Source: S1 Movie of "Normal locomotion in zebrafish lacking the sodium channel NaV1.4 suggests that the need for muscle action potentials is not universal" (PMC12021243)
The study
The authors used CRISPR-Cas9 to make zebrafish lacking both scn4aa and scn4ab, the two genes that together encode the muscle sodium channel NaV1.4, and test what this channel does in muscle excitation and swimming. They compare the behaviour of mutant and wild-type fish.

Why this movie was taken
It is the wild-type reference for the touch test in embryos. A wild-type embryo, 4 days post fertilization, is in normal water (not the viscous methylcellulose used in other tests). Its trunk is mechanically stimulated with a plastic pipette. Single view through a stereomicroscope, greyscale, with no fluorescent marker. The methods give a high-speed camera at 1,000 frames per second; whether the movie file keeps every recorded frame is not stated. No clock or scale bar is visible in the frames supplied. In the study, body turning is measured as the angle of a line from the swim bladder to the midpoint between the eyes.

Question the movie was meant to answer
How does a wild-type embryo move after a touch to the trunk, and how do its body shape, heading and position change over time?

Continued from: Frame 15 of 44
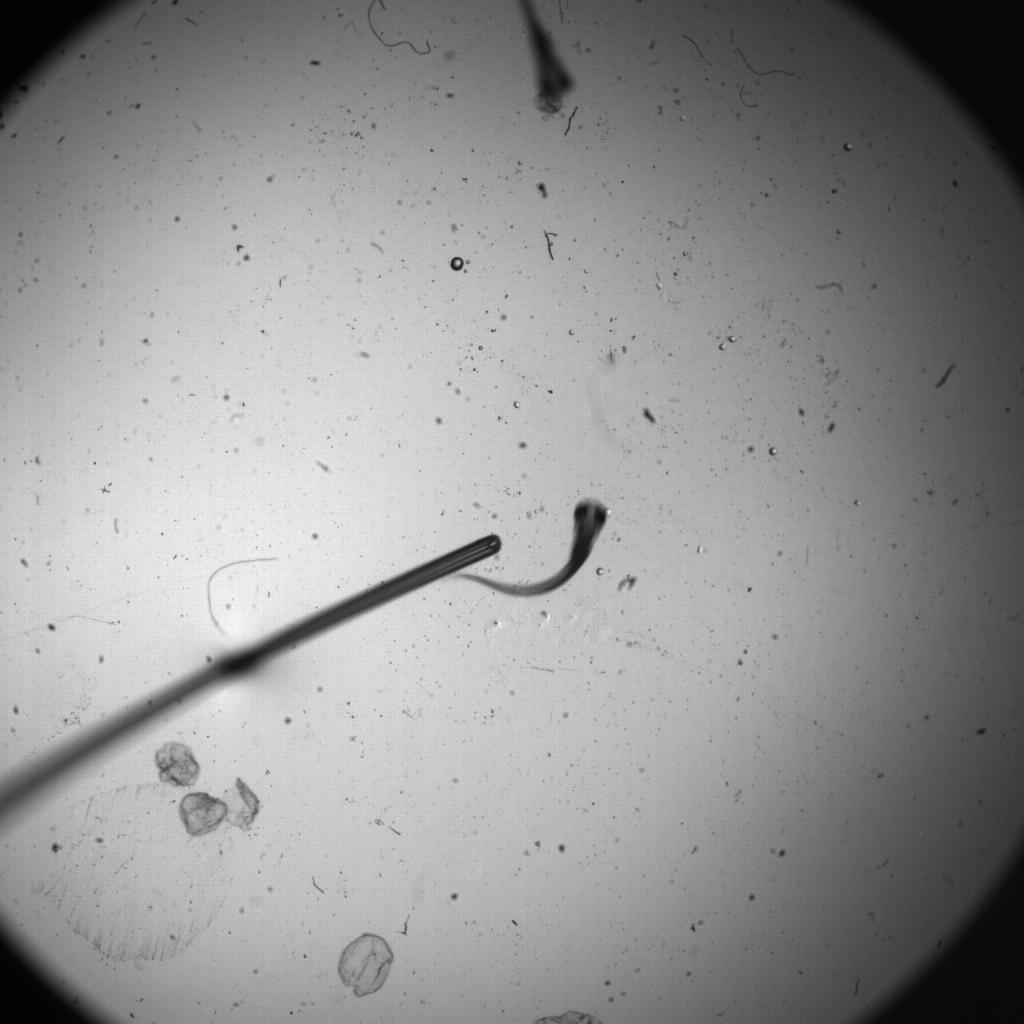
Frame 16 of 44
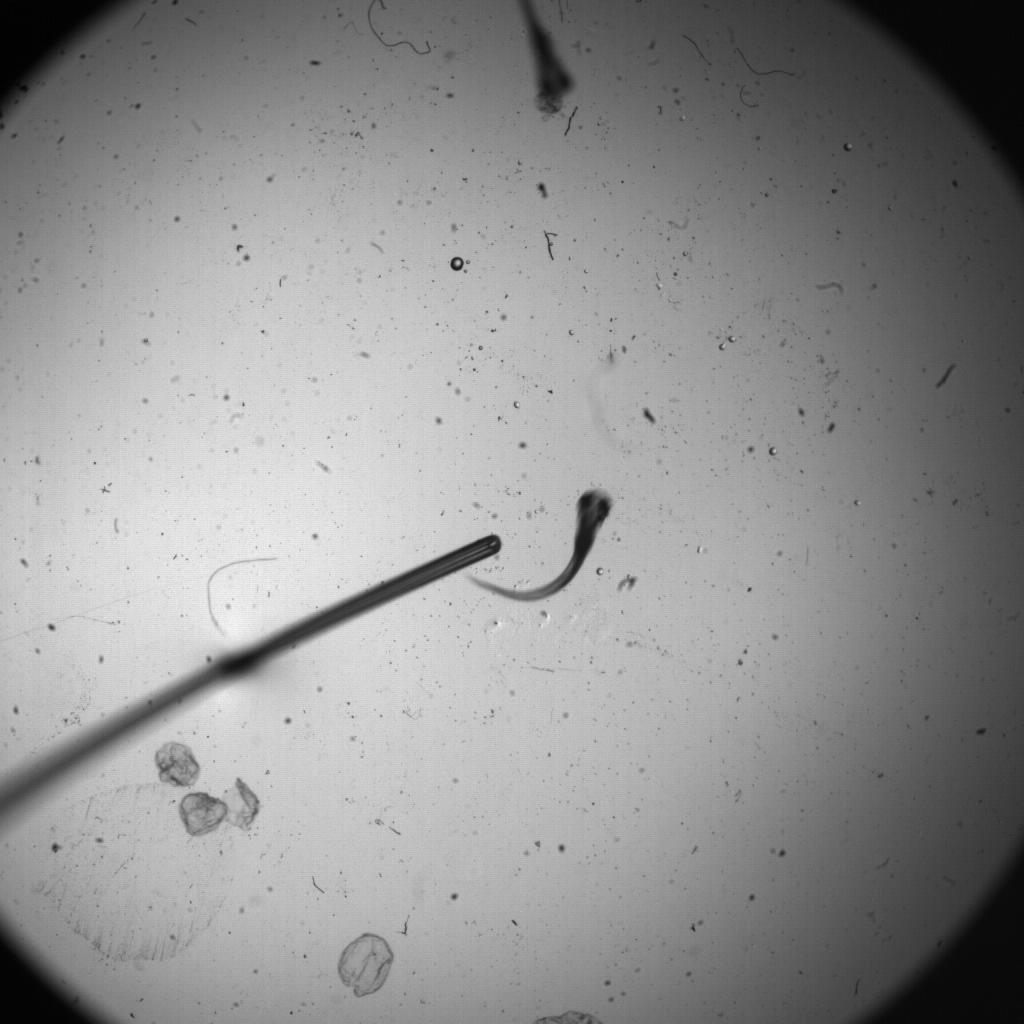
The embryo is probably ending its second half-stroke: touched-side contraction is finishing in the tail while the front stops turning. The head no longer swings toward the touched side; it holds about 20° from its starting direction, changing by only a degree or so, and has at most begun to tip back. The anterior trunk straightens behind it, so the bend is now deepest farther back.

Anterior touched-side fibres are probably relaxing, and early contraction of anterior myotomes opposite the touch may already be braking the head, as motor activity alternates a second time. Elastic recoil, or the body's reaction to the tail's stroke, could also stop the head, and only a clear bend the other way would favour active contraction.

The tail now makes one smooth C toward the touched side. A faint reverse curve remained at its tip in frame 15, so the first bend actually leaves the body here. Head and body advance by about 5% of body length, much as in the frames just before, so the stroke is keeping the fish at speed against drag.

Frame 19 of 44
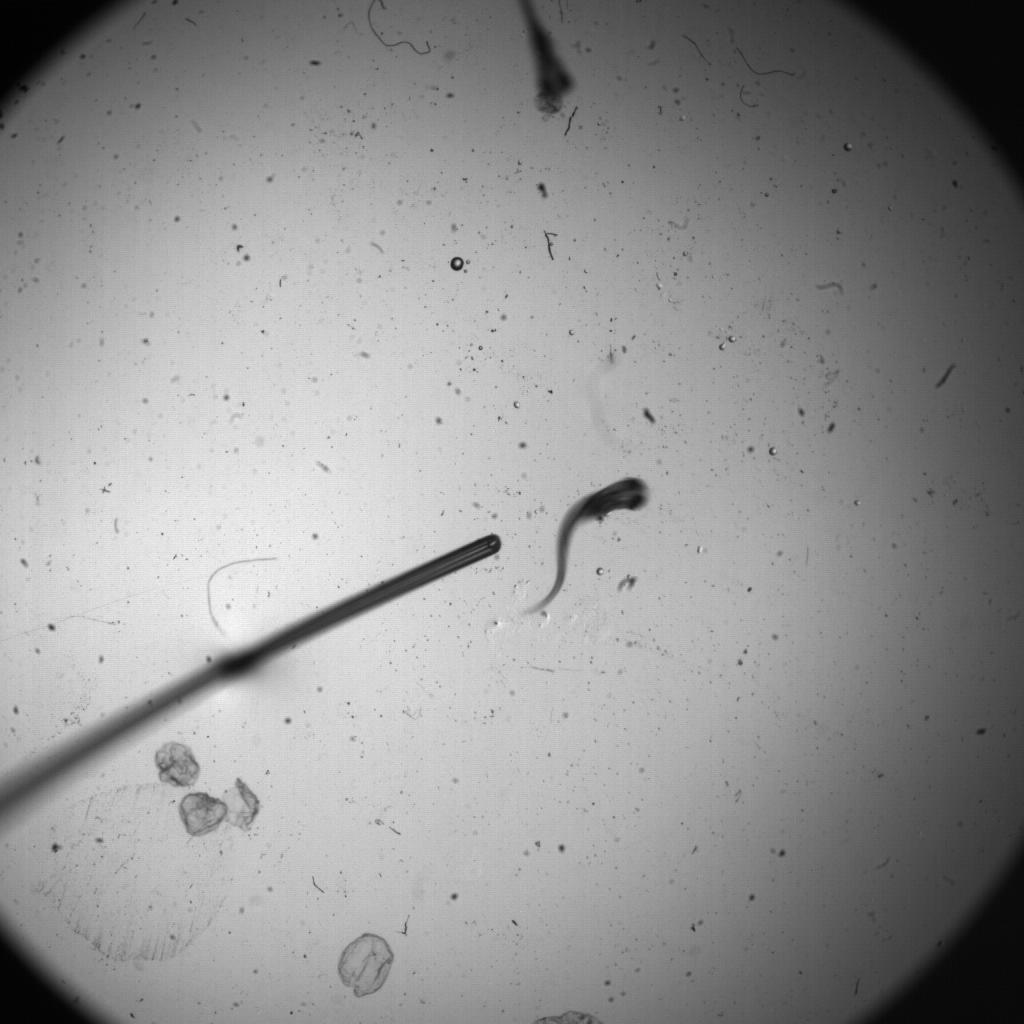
The embryo is starting a third half-stroke: anterior muscle opposite the touch now dominates again, while the touched-side bend passes out through the tail. The head swings away from the touched flank by about 15–20° per frame, to just under 80° from its starting direction. By frame 18 the anterior trunk has passed straight, and in frame 19 the trunk behind it bends further, making an S that mirrors frame 11. This continued bending answers frame 16's doubt: active contraction is more likely than recoil, though the sweeping tail may add to the turn.

The touched-side bend shrinks to the distal tail, which opens and sweeps away from the pipette as the swim bladder region advances, so the wave is still propelling the fish.

The head reversed near frames 9 and 15–16. If every recorded frame was kept, a half-cycle lasts about 6 ms (roughly 80 Hz), fast but plausible for larval burst swimming, which is known to exceed 65 Hz (PMC11697752). At this pace fast fibres must be activated and relax within milliseconds; the movie does not show whether they fire action potentials to do so.

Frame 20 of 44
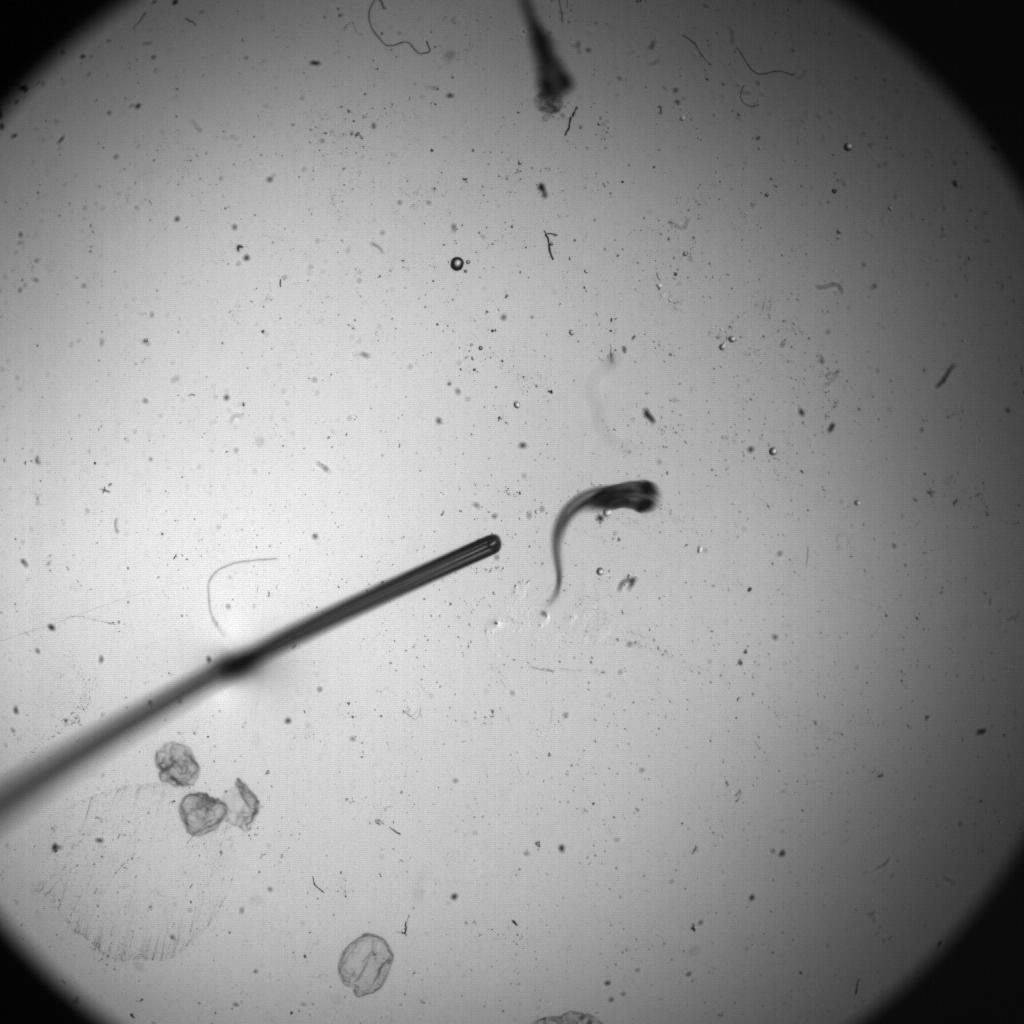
The embryo is carrying its third half-stroke down the body: muscle opposite the touch now dominates most of the trunk, and the touched-side bend has been pushed to the tail's end. The S of frame 19 becomes mainly one C open away from the touched side, with only a small reverse hook at the tip. This mirrors frame 14 six frames later, which supports a regularly alternating, tailward wave and the half-cycle of about six frames.

The head turns about another 15°, to roughly 95° from its starting direction, still short of its first peak, and blurs slightly. Meanwhile the tail sweeps to the same side and the bent mid-trunk shifts the opposite way, the recoil expected from internal bending. The head advances by only about 5% of body length.

Touched-side fibres have presumably relaxed along most of the trunk. The bend behind the swim bladder is at least as deep as its mirror image in frame 14, though shallower than the first C. That argues against marked loss of force since the second contraction, consistent with fast fibres responding again to repeated motor drive.

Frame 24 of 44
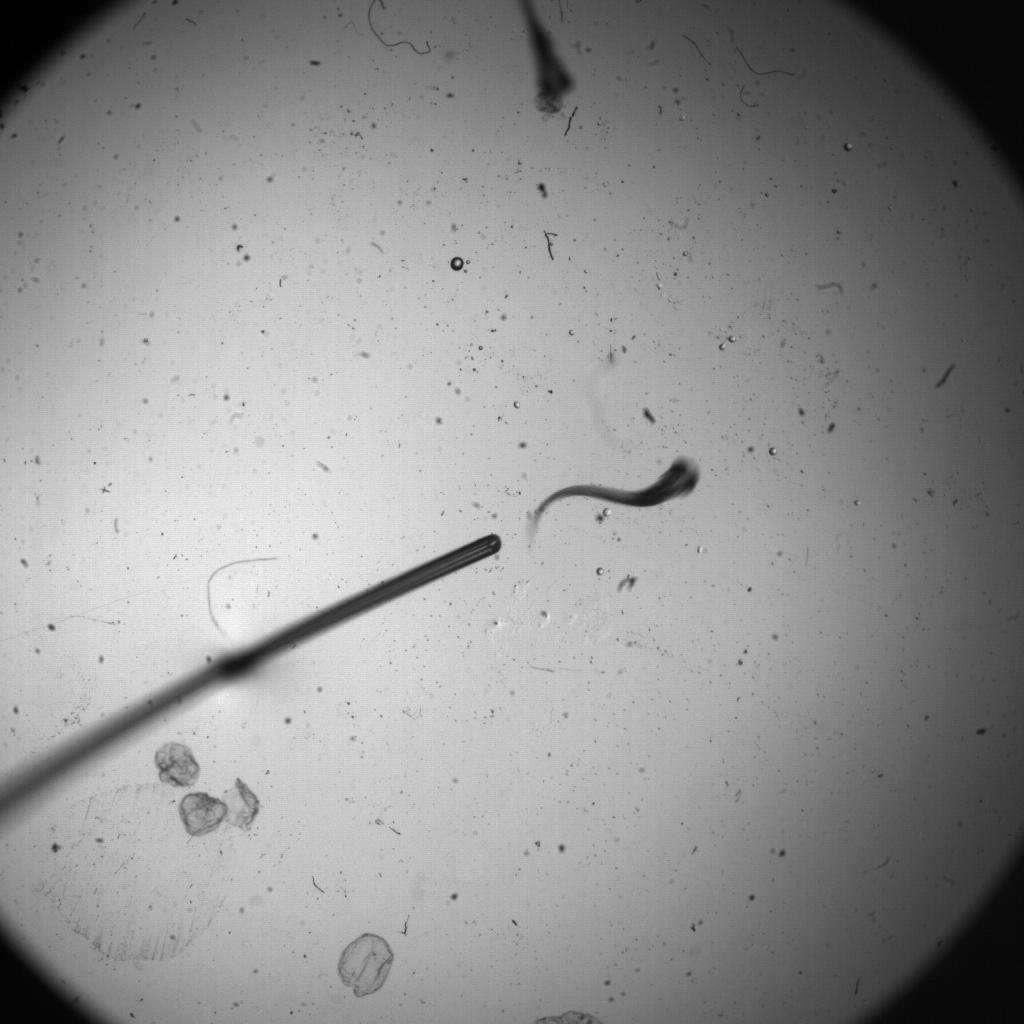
The embryo is starting a fourth half-stroke: anterior myotomes on the touched side probably take over again while the previous bend drives propulsion from the tail. The head stops turning away near frame 21, about 100° from its starting direction, as the last reverse hook leaves the tail tip. It then swings back slowly at first and faster by frame 24, to roughly 65°.

The anterior trunk has now bent past straight toward the touched side, while the tail keeps its opposite curve and its blurred tip sweeps backward. This S and heading closely match frame 12, a full cycle of about 12 frames, so they strengthen the earlier rhythm estimate and suggest that the spinal circuit and the fast fibres are still keeping pace.

The swim bladder region advances by roughly a fifth of body length in four frames, away from the pipette and roughly perpendicular to the starting heading, so the alternating bends are now carrying the fish clear of the stimulus.

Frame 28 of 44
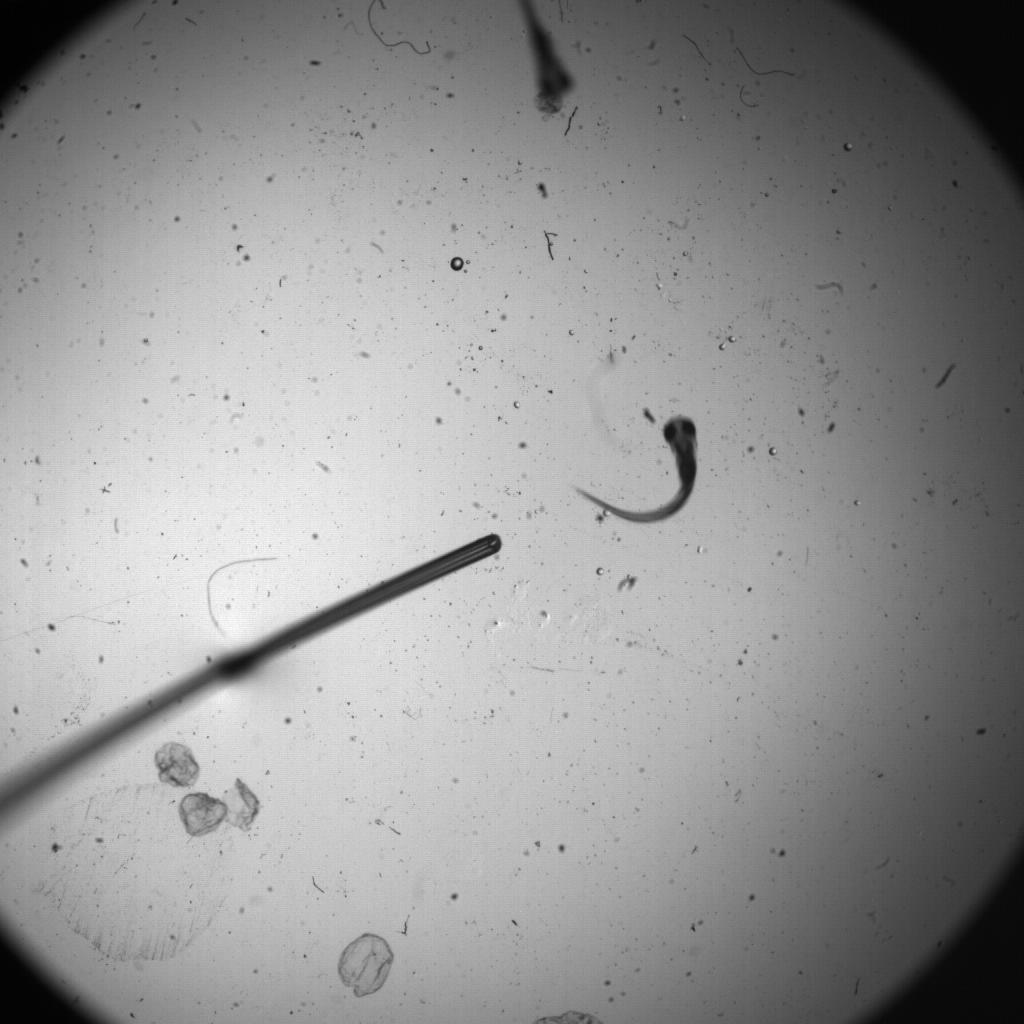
The embryo is completing most of its fourth half-stroke: touched-side muscle now shortens along most of the body, and the previous bend is running off the tail. The head keeps swinging toward the touched side, by more than 20° per frame at first and then roughly 10°, until it points a few degrees past its starting direction and looks sharp. The S becomes a deep C, and the opposite curve shrinks to a faint trace at the tail tip by frame 28.

At frame 16, one 12-frame cycle earlier, the head had already stopped. Here it still gains nearly 10° in the last frame, about seven frames after its last turning point, so this half-stroke is lasting slightly longer and swinging wider than the two before it.

The C is deeper than in the third half-stroke and the head turns as fast, which argues against failing force; the rhythm may be slowing a little without the contraction weakening. The swim bladder region advances by roughly a fifth of body length, more of it early in the interval, while the bent mid-trunk recoils away from the touched side.

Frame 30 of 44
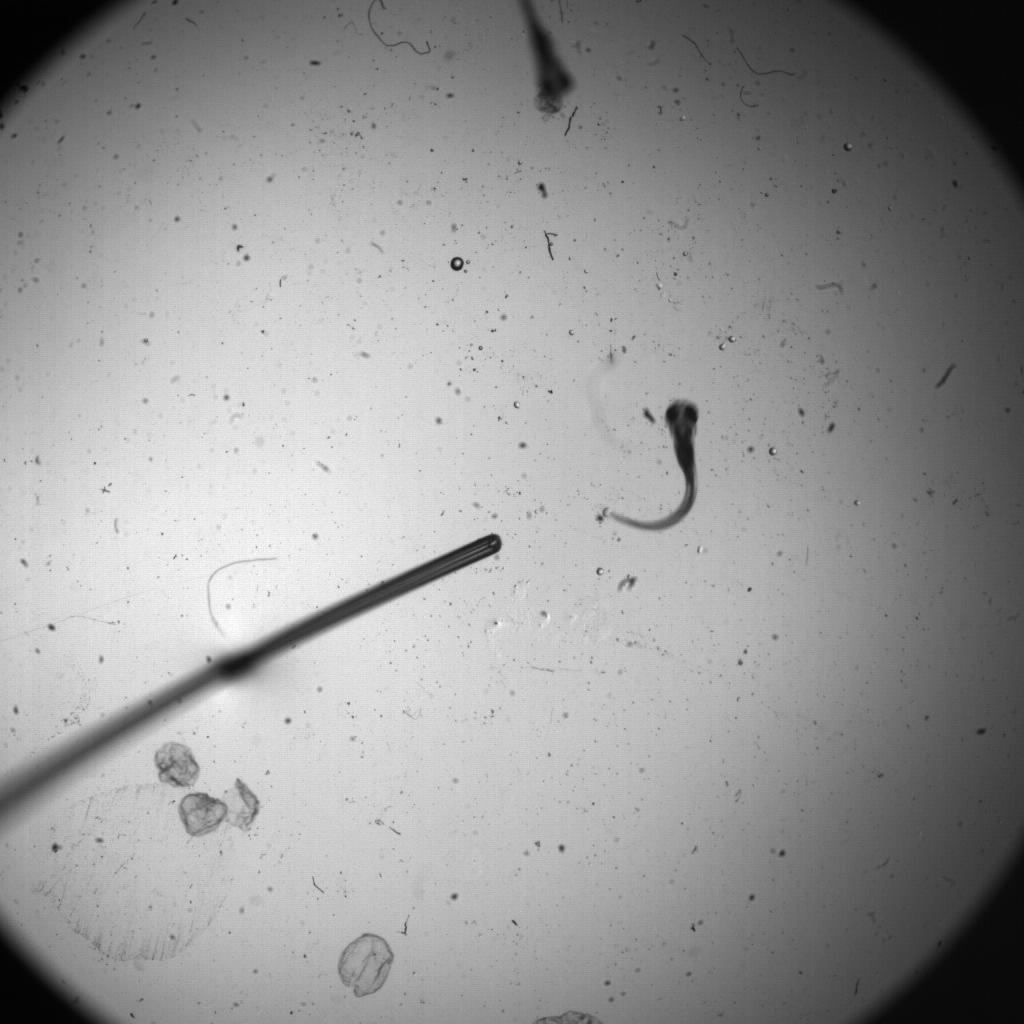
The embryo is ending its fourth half-stroke: the touched-side bend is moving into the tail, and the front of the body has stopped turning. The head holds nearly still, then tips back only about 5° by frame 30. The trunk behind the swim bladder straightens, so the bend is now deepest farther back. This resembles frame 16, with the head again near its starting direction.

Anterior touched-side fibres have probably begun to relax while posterior ones still hold the C. Elastic recoil could straighten the trunk equally well, and no bend to the opposite side yet proves a fifth contraction.

The head turned near frames 9, 15 and 21, but this turning point falls near frame 28 or 29, so the half-cycle has probably lengthened from about six frames to seven or eight. That supports frame 28's suggestion of easing motor drive. Meanwhile the head advances by slightly less than a tenth of body length as the tail is drawn along, so the fish is still travelling.

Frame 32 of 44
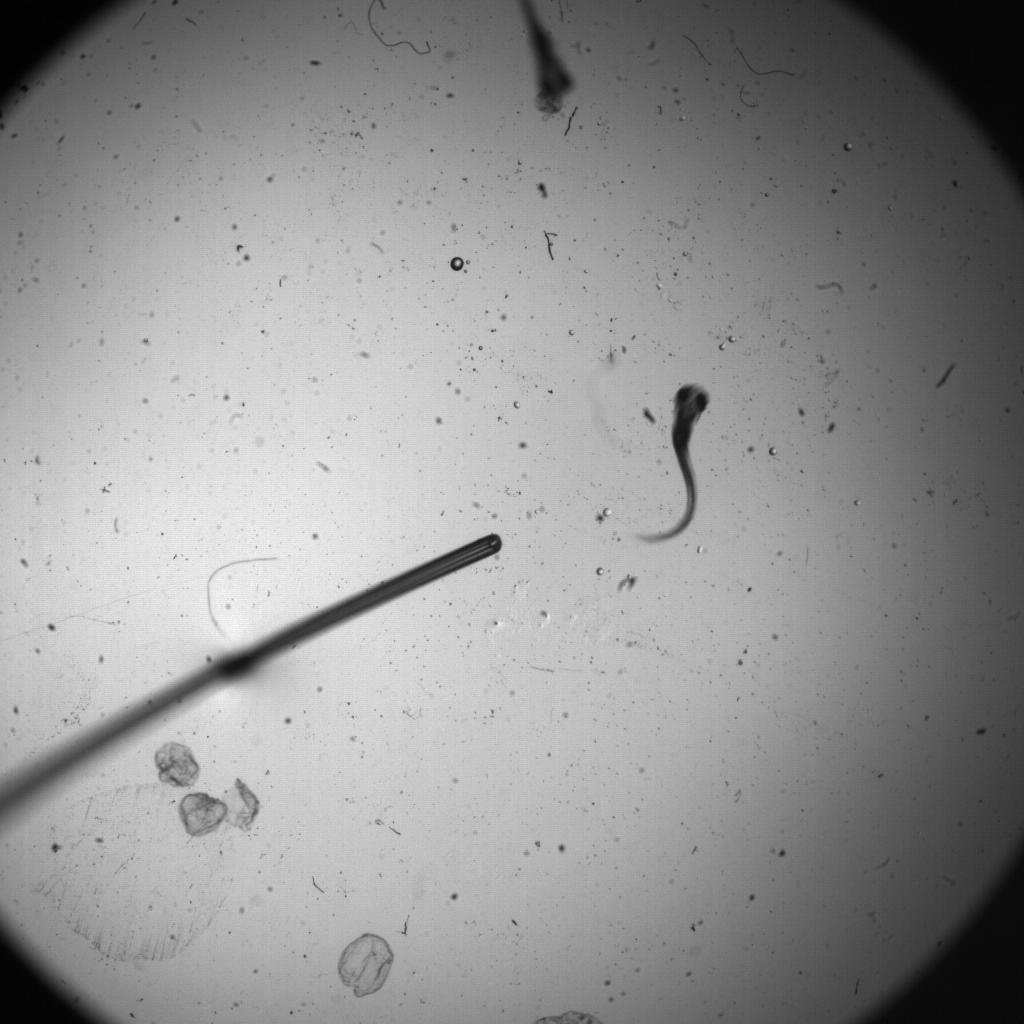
The embryo is starting a fifth half-stroke: anterior muscle opposite the touch probably takes over while the touched-side bend moves tailward and keeps pushing water. The head tips back from the touched flank by about 10° per frame, to roughly 20° from its starting direction by frame 32, where it blurs slightly. The trunk behind the swim bladder now bends past straight, making an S like that of frames 18–19. This answers frame 30's doubt: elastic recoil alone is unlikely, though the tail's reaction may add to the head's swing.

The C survives in the tail, whose blurred end opens and sweeps rearward, away from the pipette. The head advances by somewhat under a tenth of body length, while the swim bladder region shifts slightly toward the touched side, the expected recoil.

At frames 18–19 the head was turning by about 20° per frame, so this reversal runs at roughly half the earlier speed. Motor drive may therefore be easing in strength as well as rhythm, although reduced force from the same fibres would look alike.

